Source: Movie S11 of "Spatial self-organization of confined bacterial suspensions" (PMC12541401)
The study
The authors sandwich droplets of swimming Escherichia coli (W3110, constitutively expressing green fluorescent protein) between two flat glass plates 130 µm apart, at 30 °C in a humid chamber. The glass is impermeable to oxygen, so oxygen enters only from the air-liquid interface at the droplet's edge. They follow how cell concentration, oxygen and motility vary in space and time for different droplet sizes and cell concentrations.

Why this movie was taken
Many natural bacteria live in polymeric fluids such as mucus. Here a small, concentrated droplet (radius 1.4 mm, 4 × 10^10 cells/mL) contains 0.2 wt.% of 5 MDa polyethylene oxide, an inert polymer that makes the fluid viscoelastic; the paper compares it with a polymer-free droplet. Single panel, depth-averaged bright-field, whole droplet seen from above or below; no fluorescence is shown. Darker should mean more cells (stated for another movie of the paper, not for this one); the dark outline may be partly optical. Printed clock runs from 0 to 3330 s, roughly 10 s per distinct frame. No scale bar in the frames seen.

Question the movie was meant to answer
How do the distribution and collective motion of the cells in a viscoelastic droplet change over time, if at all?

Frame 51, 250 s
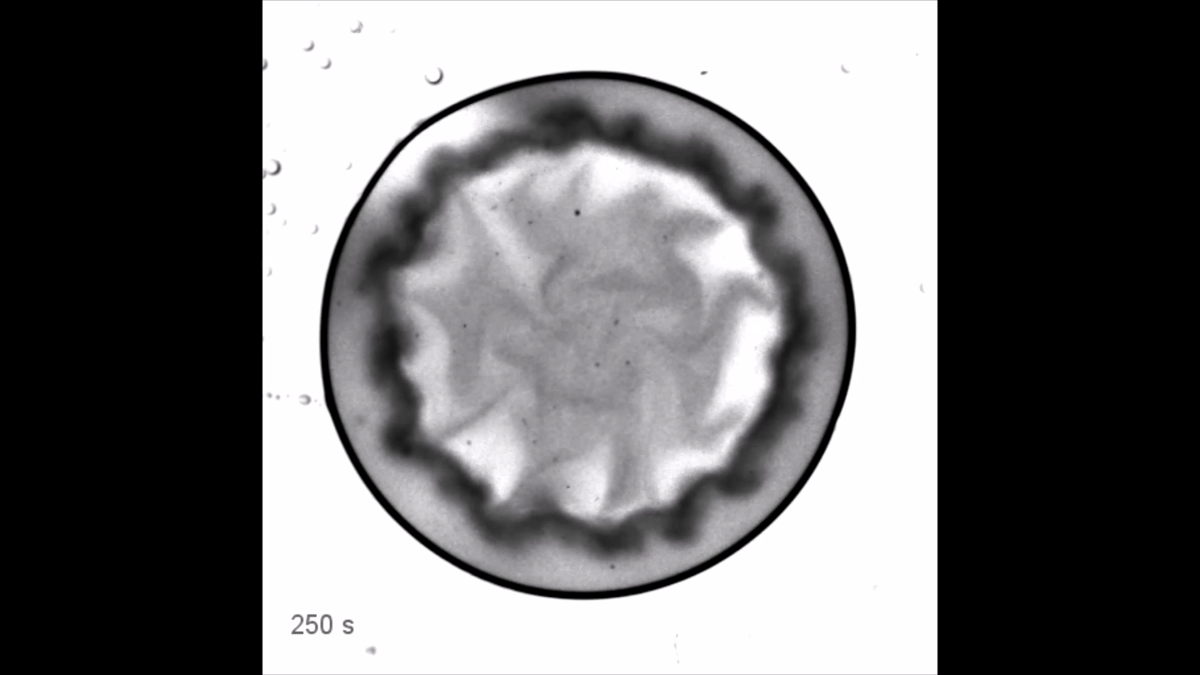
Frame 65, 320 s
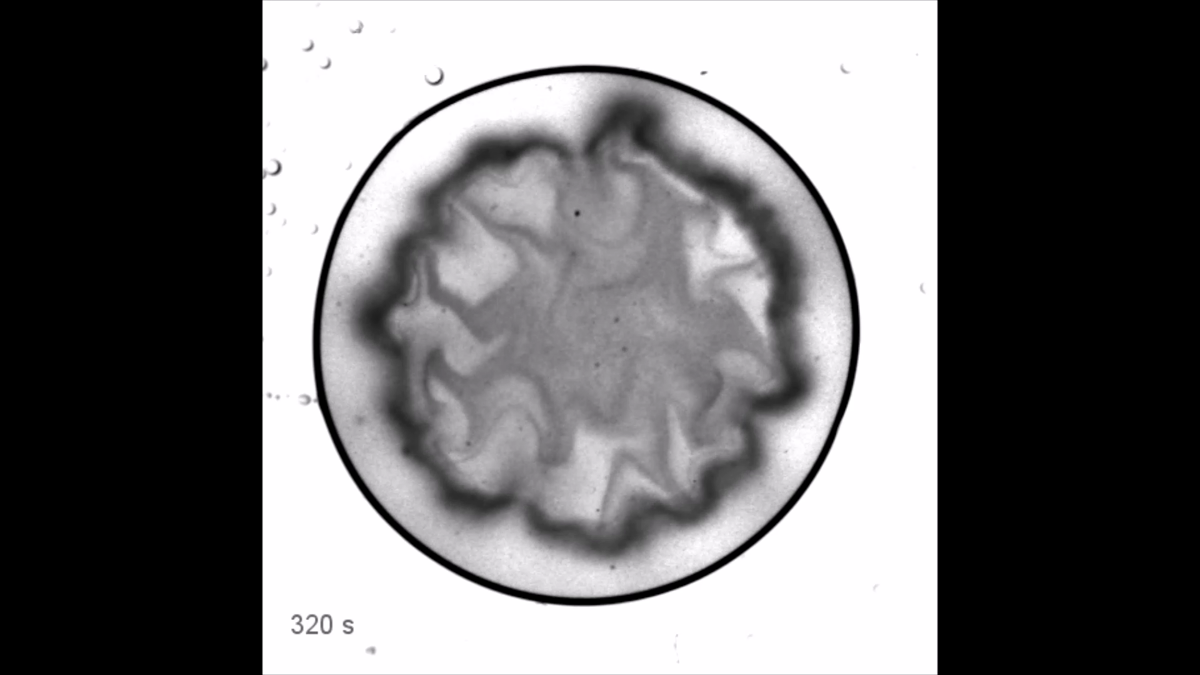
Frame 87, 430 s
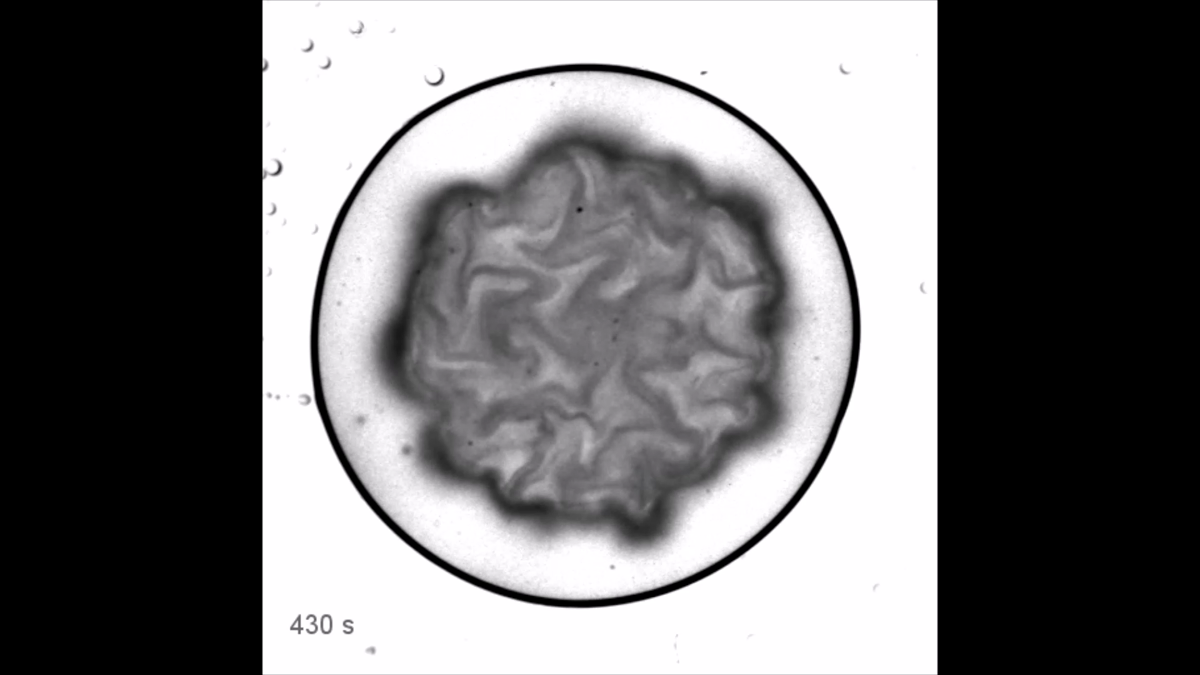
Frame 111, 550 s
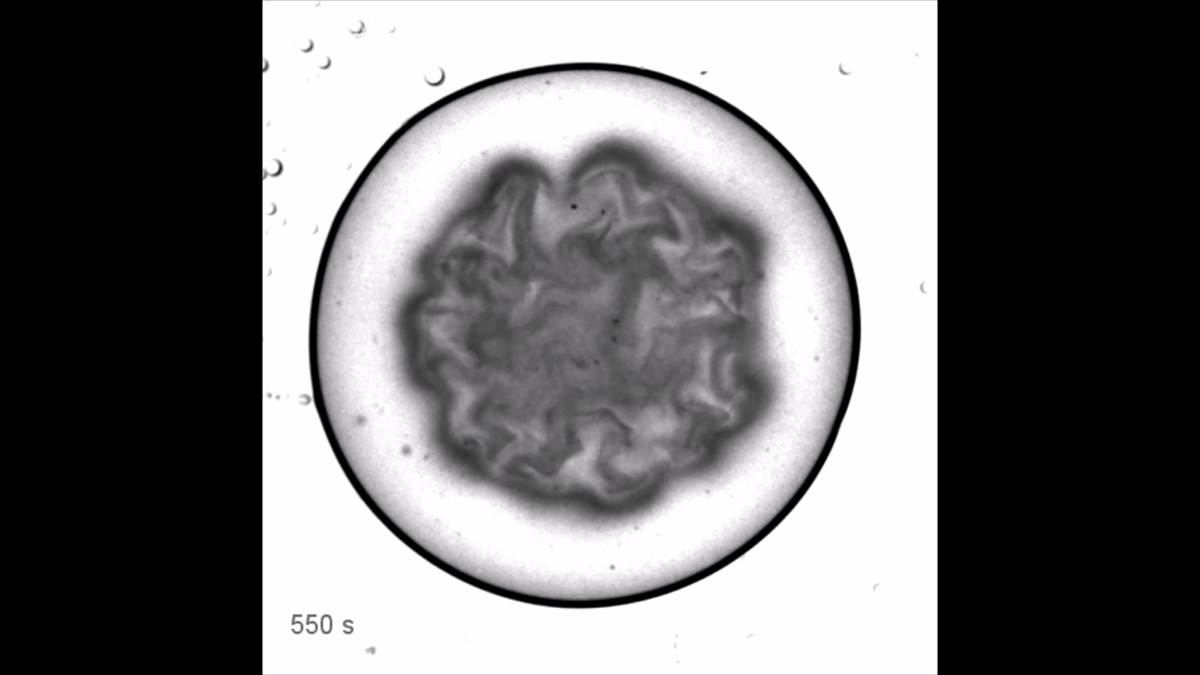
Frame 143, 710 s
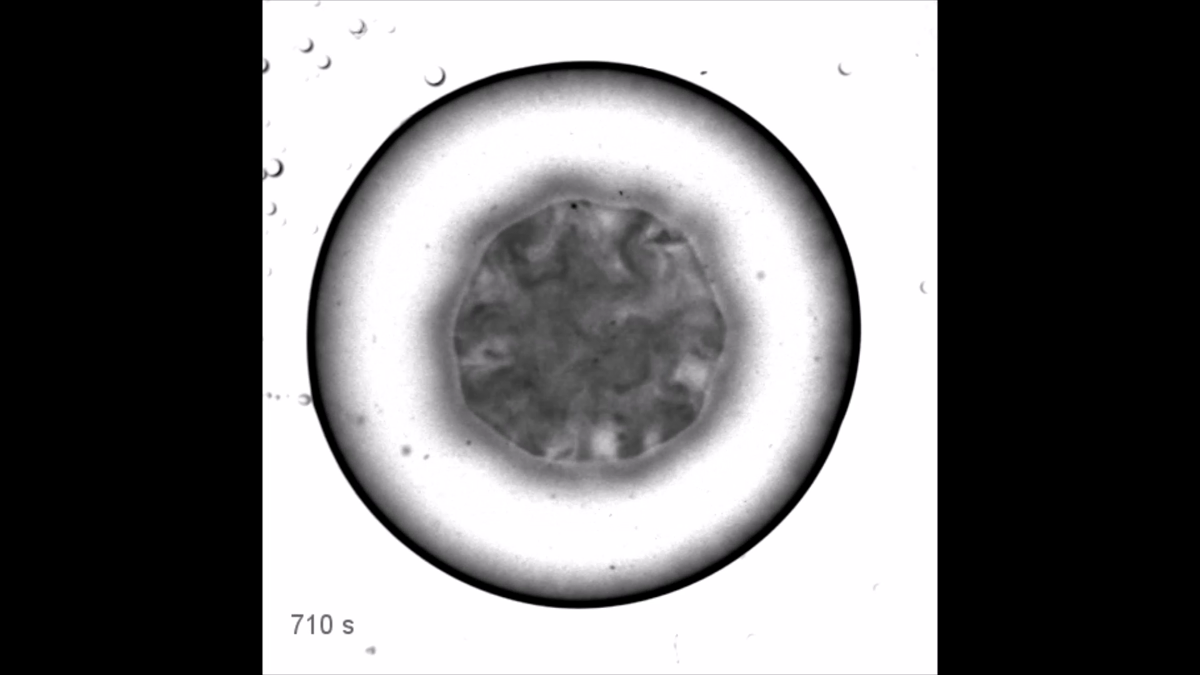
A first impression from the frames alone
Cells abandon the best-oxygenated rim, then return to it a few minutes later. Seen: the rim pales from about 120 s and is nearly empty around the whole circumference by about 300-430 s, while a dark band forms next to the core. From about 550 s a collar builds again at the air interface and becomes dense by 970 s. Inference: fixed attraction to high oxygen cannot explain both phases. Cells may switch oxygen preference as their energy state changes. They may first avoid high oxygen, or first be drawn to something else near the core, such as a consumed nutrient or a secreted signal. A second subpopulation could also sort out slowly. The notes report no emptying of the outer zone and no collar in the polymer-free small droplet, so the polymer may enable or unmask the reversal. This single movie cannot show that.

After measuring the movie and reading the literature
Swimming bacteria desert droplet's airy edge, then return
In the one polymer-thickened droplet filmed, the zone just inside the oxygen-rich edge first fills slightly with swimming E. coli, almost empties within about seven minutes, and then fills with a dense collar while the oxygen-starved core shrinks; why this happens was not tested.

First, what is missing. This is one polymer droplet, without an oxygen map, tracer beads, mutants or a replicate. Visible specks are stuck to the glass, so bulk flow could not be measured. The cause of what follows is untested.

A droplet of E. coli pressed between glass plates breathes only through its edge. Cells in the middle run out of oxygen and stop; cells near the edge keep swimming. Do they abandon the best-oxygenated zone and later return?

By transmitted light, yes. Rim optical density rises from 10545 to 14799 in 120 s, falls to 667 at 420 s, is recovering by 540 s and passes its first peak by 960 s. Emptying covers 12 of 12 sectors. A dark band forms at the core edge and its outer boundary moves inward at about 1 µm/s. The later collar appears beyond a clear gap. Display saturation makes 'nearly empty' a bound, and a very thin layer under the dark outline cannot be excluded.

The droplet also spreads by 27% in area, and condensate fuses at upper left at 200-210 s, just before the first clear patch. Other sectors pale on their own, so fusion probably hastened one sector.

None of three polymer-free recordings shows the full sequence. The small concentrated droplet keeps its rim: grey 86, 103, 87, then 64, though its mid-annulus clears and refills. The large one shows the first half: near-edge grey rises from 81 to 158 beside a dark band. So draining is not special to polymer; refilling was seen once.

The paper reports annulus depletion, then localization at the interface, and Fig. 4 displays both. Its dual-sink account is the likeliest basis. Its attraction-only simulation fills and then empties the 0.86-0.94 zone, as here, but outward into a lasting edge layer and without refill. That time course and mismatch are what remain unreported.

The first reader argued that fixed attraction cannot explain both phases. With constant uptake my simulations agree: 0 of 144 settings. Among further variants 11 of 64 fall and recover; the best listed all have uptake declining with time, and one uses attraction alone. They were not shown to reproduce the clear gap or dense collar. A switch in oxygen preference is therefore possible but neither shown nor required.

Deciding tests: oxygen imaging, sparsely labelled cells and free beads in several polymer droplets without condensate.

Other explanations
(1) FIXED PREFERENCE FOR INTERMEDIATE OXYGEN, about 15%. FOR: the band follows the shrinking core edge; simulated optimum rules empty the rim deeply (0.05). AGAINST: that minimum comes at 1220 s, far too late, and the listed returns also need falling uptake; S4 and S6 show no avoidance of the air edge.
(2) SWITCH OF OXYGEN PREFERENCE WITH ENERGY STATE, about 8%. FOR: would give the sign change. AGAINST: no data on single cells or oxygen here; not required by the models.
(3) CHASE OF A CONSUMED SOLUTE OR SIGNAL, about 5%. AGAINST: cells washed three times and held in non-metabolised buffer. Not excluded.
(4) POLYMER-DRIVEN CLUMPING OR DENSITY-DRIVEN FLOW, about 9%. FOR: polymer, swirls, SI reports top-down flow near the core. Polymer depletion attraction is recalled from memory, untested. AGAINST: S2 drains without polymer. Specks are nearly all stuck to glass, so flow was not measurable.
(5) WATER TAKE-UP, SPREADING OR CONDENSATE MERGING, about 5% as main cause. FOR: area +27%; merger just before the first clear patch. AGAINST: other sectors pale independently, and dilution cannot refill the rim. It probably hastened one sector.
(6) OPTICAL CHANGE ONLY, about 3%: the rim nears the empty background and later becomes darker than at the start. But grey does depend on more than cell number: the early core looks paler than the annulus.

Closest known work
NEAREST, OPENED: PMC12541401 (source). Same movie, annulus depletion and later edge collar both given. Left as new: the rise-fall-refill time course of the near-edge zone, and its mismatch with the paper's simulation S10.
OPENED, passages only: PMC5516866. B. subtilis goes to the highest oxygen ('monotonic aerotaxis'); reviews the optimum-oxygen debate and E. coli energy taxis through Aer and Tsr; no reversal in time.
NOT OPENED, abstract openings only: PMC13059710, E. coli Aer as bidirectional redox sensor giving avoidance of reactive oxygen in swarms; PMC6525433, aerotactic bands in Azospirillum; PMC4726332, E. coli crossing a thin hydrogel under an oxygen gradient; PMC8378850, Dictyostelium ring moving outward in self-made hypoxia.
Five searches of open papers found no empty-then-refill sequence; that is a limited search.

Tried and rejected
First outline fit failed in many frames; replaced.
Speck tracking as a flow test: specks are mostly glass-bound, uninformative.
Condensate merger as sole cause: rejected by sector timing.
Area dilution as sole cause: too small and cannot reverse.
Attraction-only simulation, constant uptake: 0 of 144 met the test. The strong claim that fixed attraction cannot work was then weakened by the second run, 11 of 64.
S2 after frame 51: outline fit jumped to the core (area 505299), so later S2 frames are judged by eye only.
Could not be run: oxygen imaging, tracer beads, taxis mutants, second polymer droplet.

